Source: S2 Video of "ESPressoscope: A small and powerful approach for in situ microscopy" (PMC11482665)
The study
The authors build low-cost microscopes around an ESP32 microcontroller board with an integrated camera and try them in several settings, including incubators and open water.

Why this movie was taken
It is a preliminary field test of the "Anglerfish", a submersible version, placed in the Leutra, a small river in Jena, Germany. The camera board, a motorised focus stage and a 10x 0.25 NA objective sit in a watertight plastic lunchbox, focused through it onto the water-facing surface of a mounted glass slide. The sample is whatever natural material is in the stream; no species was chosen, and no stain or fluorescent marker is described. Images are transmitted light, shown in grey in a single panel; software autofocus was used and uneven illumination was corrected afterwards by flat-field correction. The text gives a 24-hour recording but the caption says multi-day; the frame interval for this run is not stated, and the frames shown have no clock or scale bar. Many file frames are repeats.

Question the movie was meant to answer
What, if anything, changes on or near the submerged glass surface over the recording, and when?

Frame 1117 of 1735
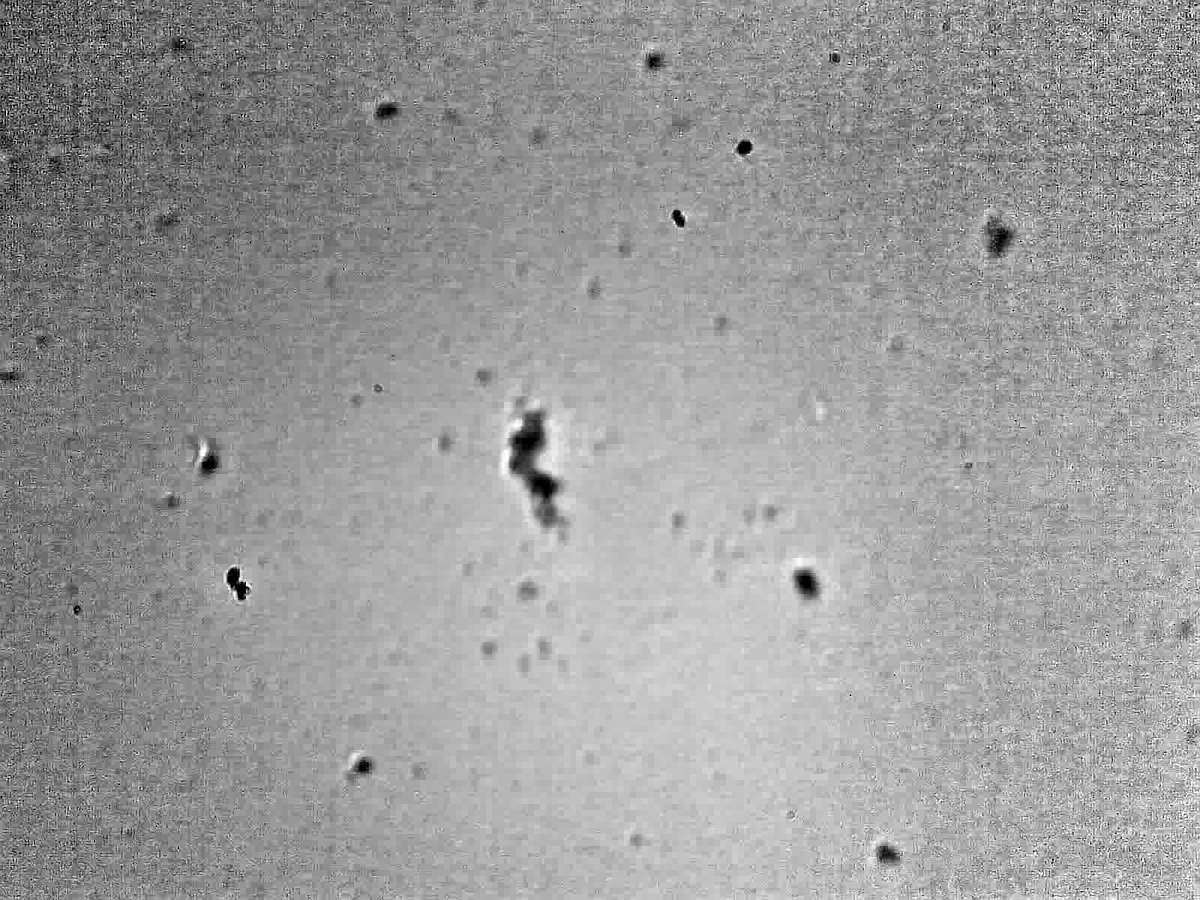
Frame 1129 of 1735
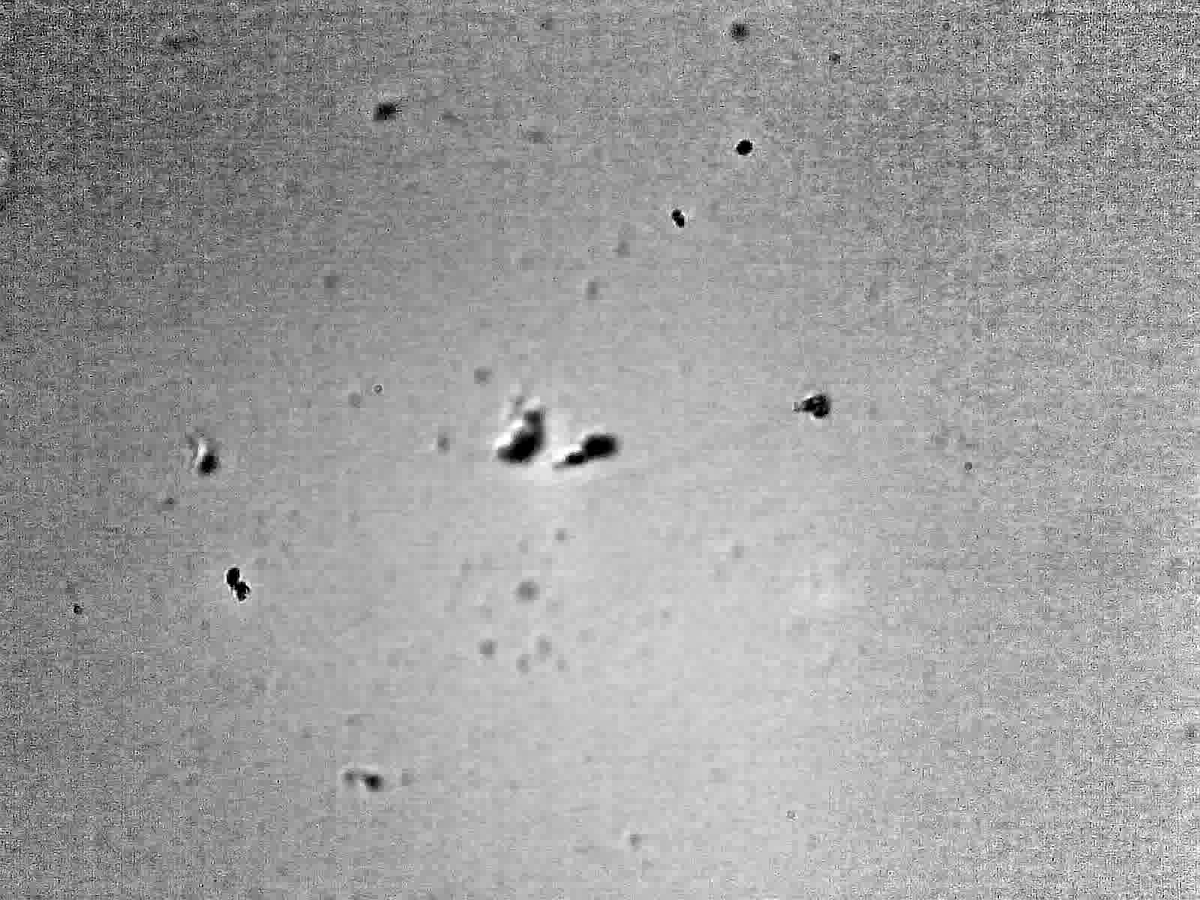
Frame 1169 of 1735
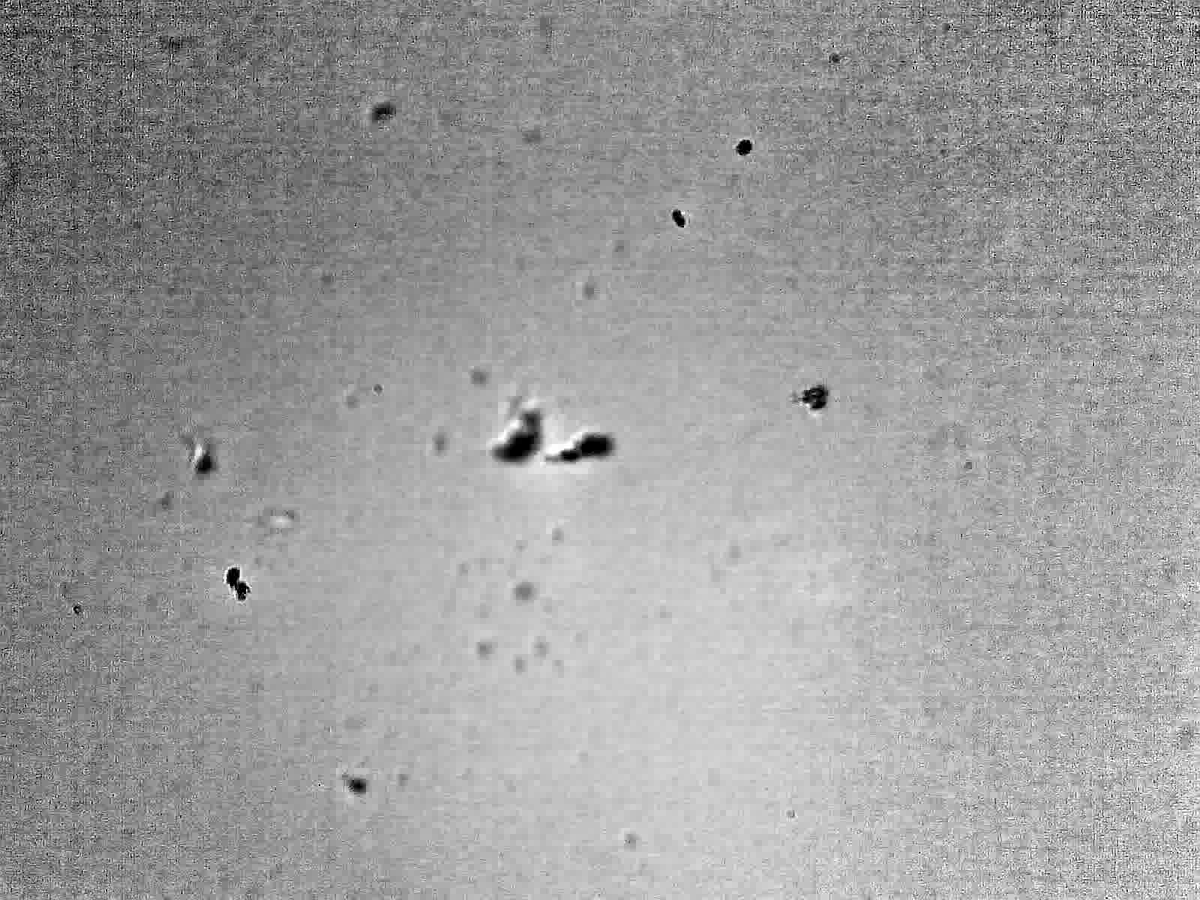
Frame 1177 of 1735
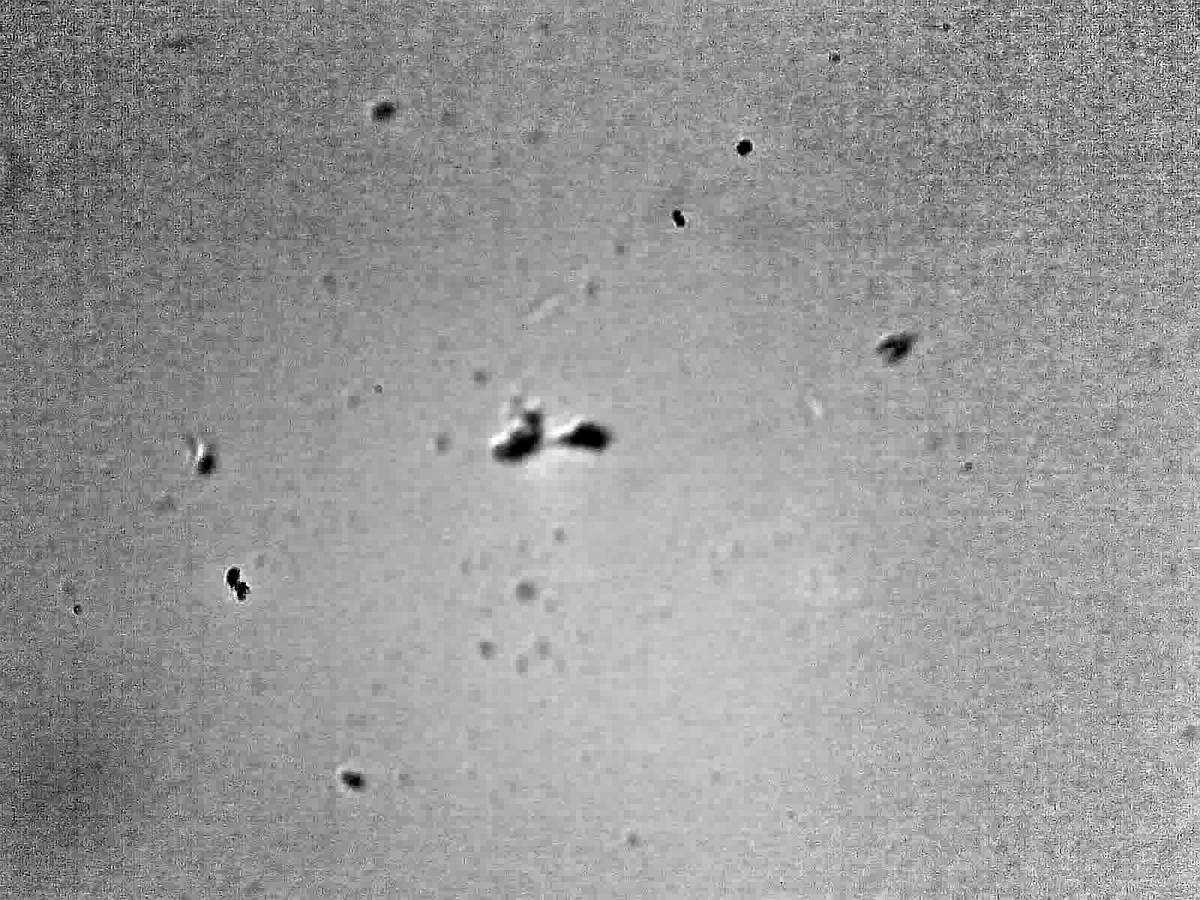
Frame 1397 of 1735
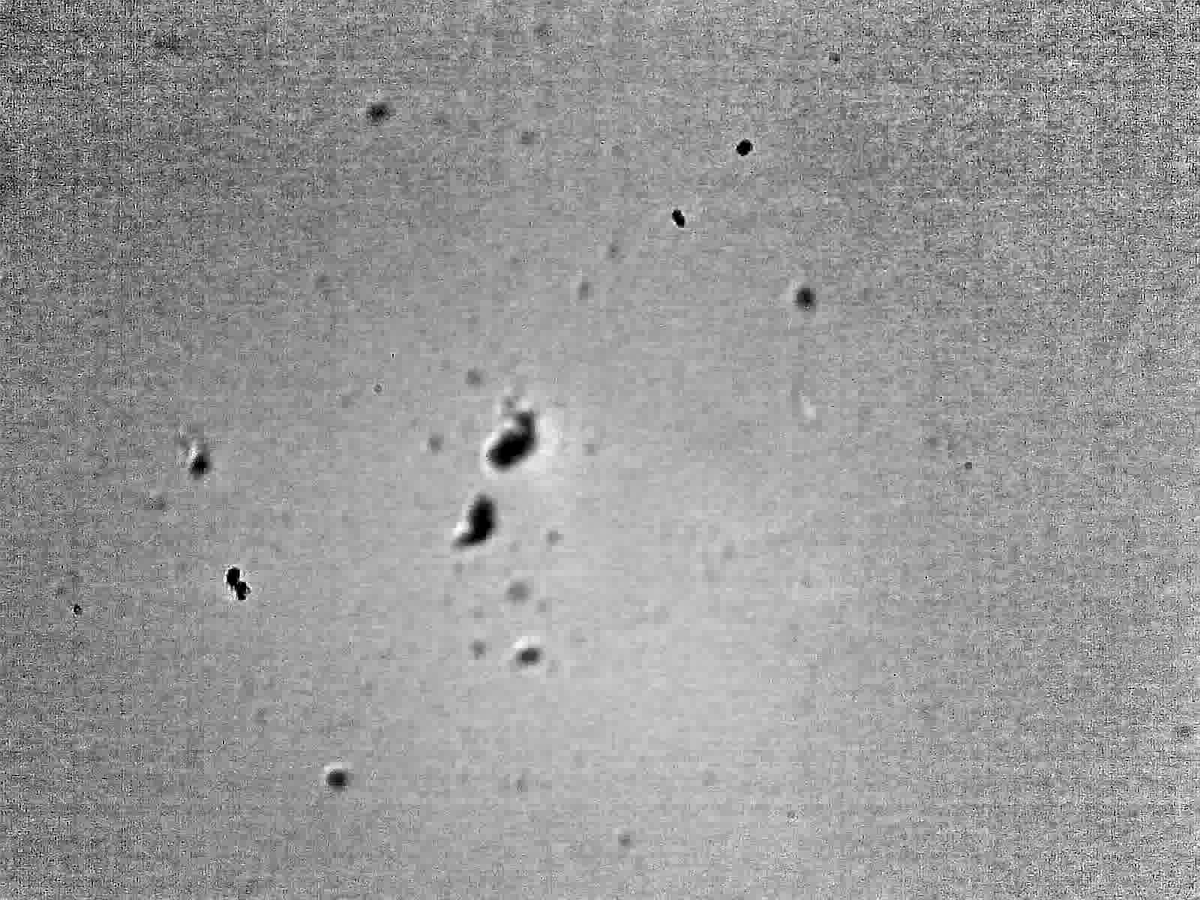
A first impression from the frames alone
Separated pieces sway as one linked assembly, then the assembly gives way. Seen in frames: my notes record the right half and ragged body rising and falling in step (correlation about 0.95) with two blurred forms, while the flake and low body stay still. The ragged body and blurred forms then vanish, and by about 1276 the right half lies below its partner. The remaining upper half also has a different outline at 1287 from 1238. Established knowledge: biofilm streamers oscillate in turbulent flow (PMC11735801). Inference: a transparent strand of mucus, silk or polymer hung from the deposit, loaded it with drag, and tore free. No strand is resolved.

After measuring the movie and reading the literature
Stream debris sways together, then is gone
In one event on glass in a small river, half of a deposit swung in step with three bodies near it for about fifty minutes; the three bodies were then gone between two images and the swinging half flopped to a new position, but whether anything joined them was not seen.

One half of a small deposit on submerged glass swings in step with a ragged body and two blurred forms, until those three are gone and the half itself lies elsewhere. This is one event, and nothing joining the pieces was seen.

The movement is real. Across 27 frames the right half and the ragged body correlate at 0.98 vertically and step the same way in 25 of 26 intervals; for the upper blurred form it is 22 of 26. No permutation in 20,000 matches the main value. Four attached controls move by about one pixel or less, while the free bodies move by 20-36. Stage movement and refocusing are excluded. No unlinked suspended body stayed in view, so a shared current lacks a control.

The sway starts with a jump at 1171-1174, when part of the view is shadowed. The ragged body moves outward from 262 to about 470 pixels, and another blurred form appears at 1225 and shifts by the same vector as the upper one. All three free bodies are present at 1270 and none at 1273; by 1276 the right half lies below its partner. It then hardly moves.

The strand proposed by the first reader fared poorly. Aligned stacks show no line, although injected lines of 1% contrast were recovered. The half also turns too far for a straight cord. A partial correlation that first seemed to favour a link is matched by simulated unlinked bodies under one driver. What still favours a link is the common start, the joint loss and the half's displacement at that moment. I put a physical connection at about 60%, with one transparent fragment as likely as a faint thread, and separately held bodies in one current at about 35%. The different sway axes of the ragged body and the upper form are unexplained.

Streaked exposures show fast motion sampled too rarely to test a travelling lag. Flow as the cause, and tearing, are inferences.

The paper does not report the episode: its text mentions passing organisms, Fig 3d-e show the earlier deposit, and the supplements viewed show other tests. The 6h2m label matches frame 661 and gives the approximate clock.

Streamers that stretch and fail are known from laboratory channels. At most this is a field example of that broad kind, and it may be ordinary snagged debris. Faster imaging with focal stacks and a polysaccharide stain would decide whether a strand exists.

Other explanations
1. Separately held bodies sharing one fluctuating current (about 35%). For: no strand; R swings too far for a cord; the partial correlation is what a shared driver gives; no suspended unlinked control exists to rule it out. Against: three bodies lost in one decoded interval and R moved by the next, though one gust or passing object could do this; R stills afterwards, but in a different pose, so this is not decisive.
2. One large transparent fragment (leaf, moss, alga, exuvia) with G, B and Q as dense spots: a form of the linked account, not separable from a strand. For: B and Q shift by the same vector; B resolves into two lobes. Against: G-B distance grows 343 to 530 px and Q scores only from 1225, so it would have to deform or turn.
3. A living attached animal (about 3%). For: parts move. Against: no organism resolved and all parts go together. The sway axes of G (0.53,-0.85) and B (0.85,-0.53) differ by about 26 degrees and G's streaks lie nearer B's axis; this is unexplained under any account.
4. Stage, focus or camera movement (below 1%): excluded by still controls.
5. Chance or slow drift (below 1%): excluded.

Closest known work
Nearest opened: PMC4997318 (passages): floc-mediated streamers with embedded beads stretch in microchannels and fail locally far from the walls. Same: markers separate over time, then the assembly fails. Differs: resolved streamer, creeping steady flow, one cultured species.
PMC4538384 (passages): an attached floc is sheared into a streamer, with stretch oscillating between 1 and about 3 under oscillating flow. Differs: micropillars, visible material.
PMC11735801 (passages): Bacillus subtilis streamers on a base structure in laminar flow; oscillation in turbulent flow is cited there to Stoodley et al., which I did not open.
Abstract only: PMC7062730 (streamers on an oil drop), PMC8526168 (simulated streamers).
Left as new: only a field example in a stream, with a deposit half moved when its neighbours go; no streamer is shown here. Field-directed searches found no match, which is weak evidence.

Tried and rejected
Strand search by aligned stacks: negative for R-G, B-G, R-B, B-Q; power shown by injected lines for R-G only. Partial correlation as proof of a link: withdrawn after the common-driver simulation. Lag with distance: no lag peak, uninformative at about 1.6 min per decoded frame. Straight cord and in-plane rigid rotation: rejected. Dark frames 718, 1084, 1120, 1150, 1162, 1186: four cluster near the onset, none at the release; cause unknown. First R tracker lost R in four frames, replaced. Template-matched controls scored poorly, replaced by centroids. The small dot control jumped between specks (SD 8-10 px), discarded. Search for other sway episodes: script gave no output. My earlier statement that all sway in the same direction is corrected: axes differ by about 26 degrees.

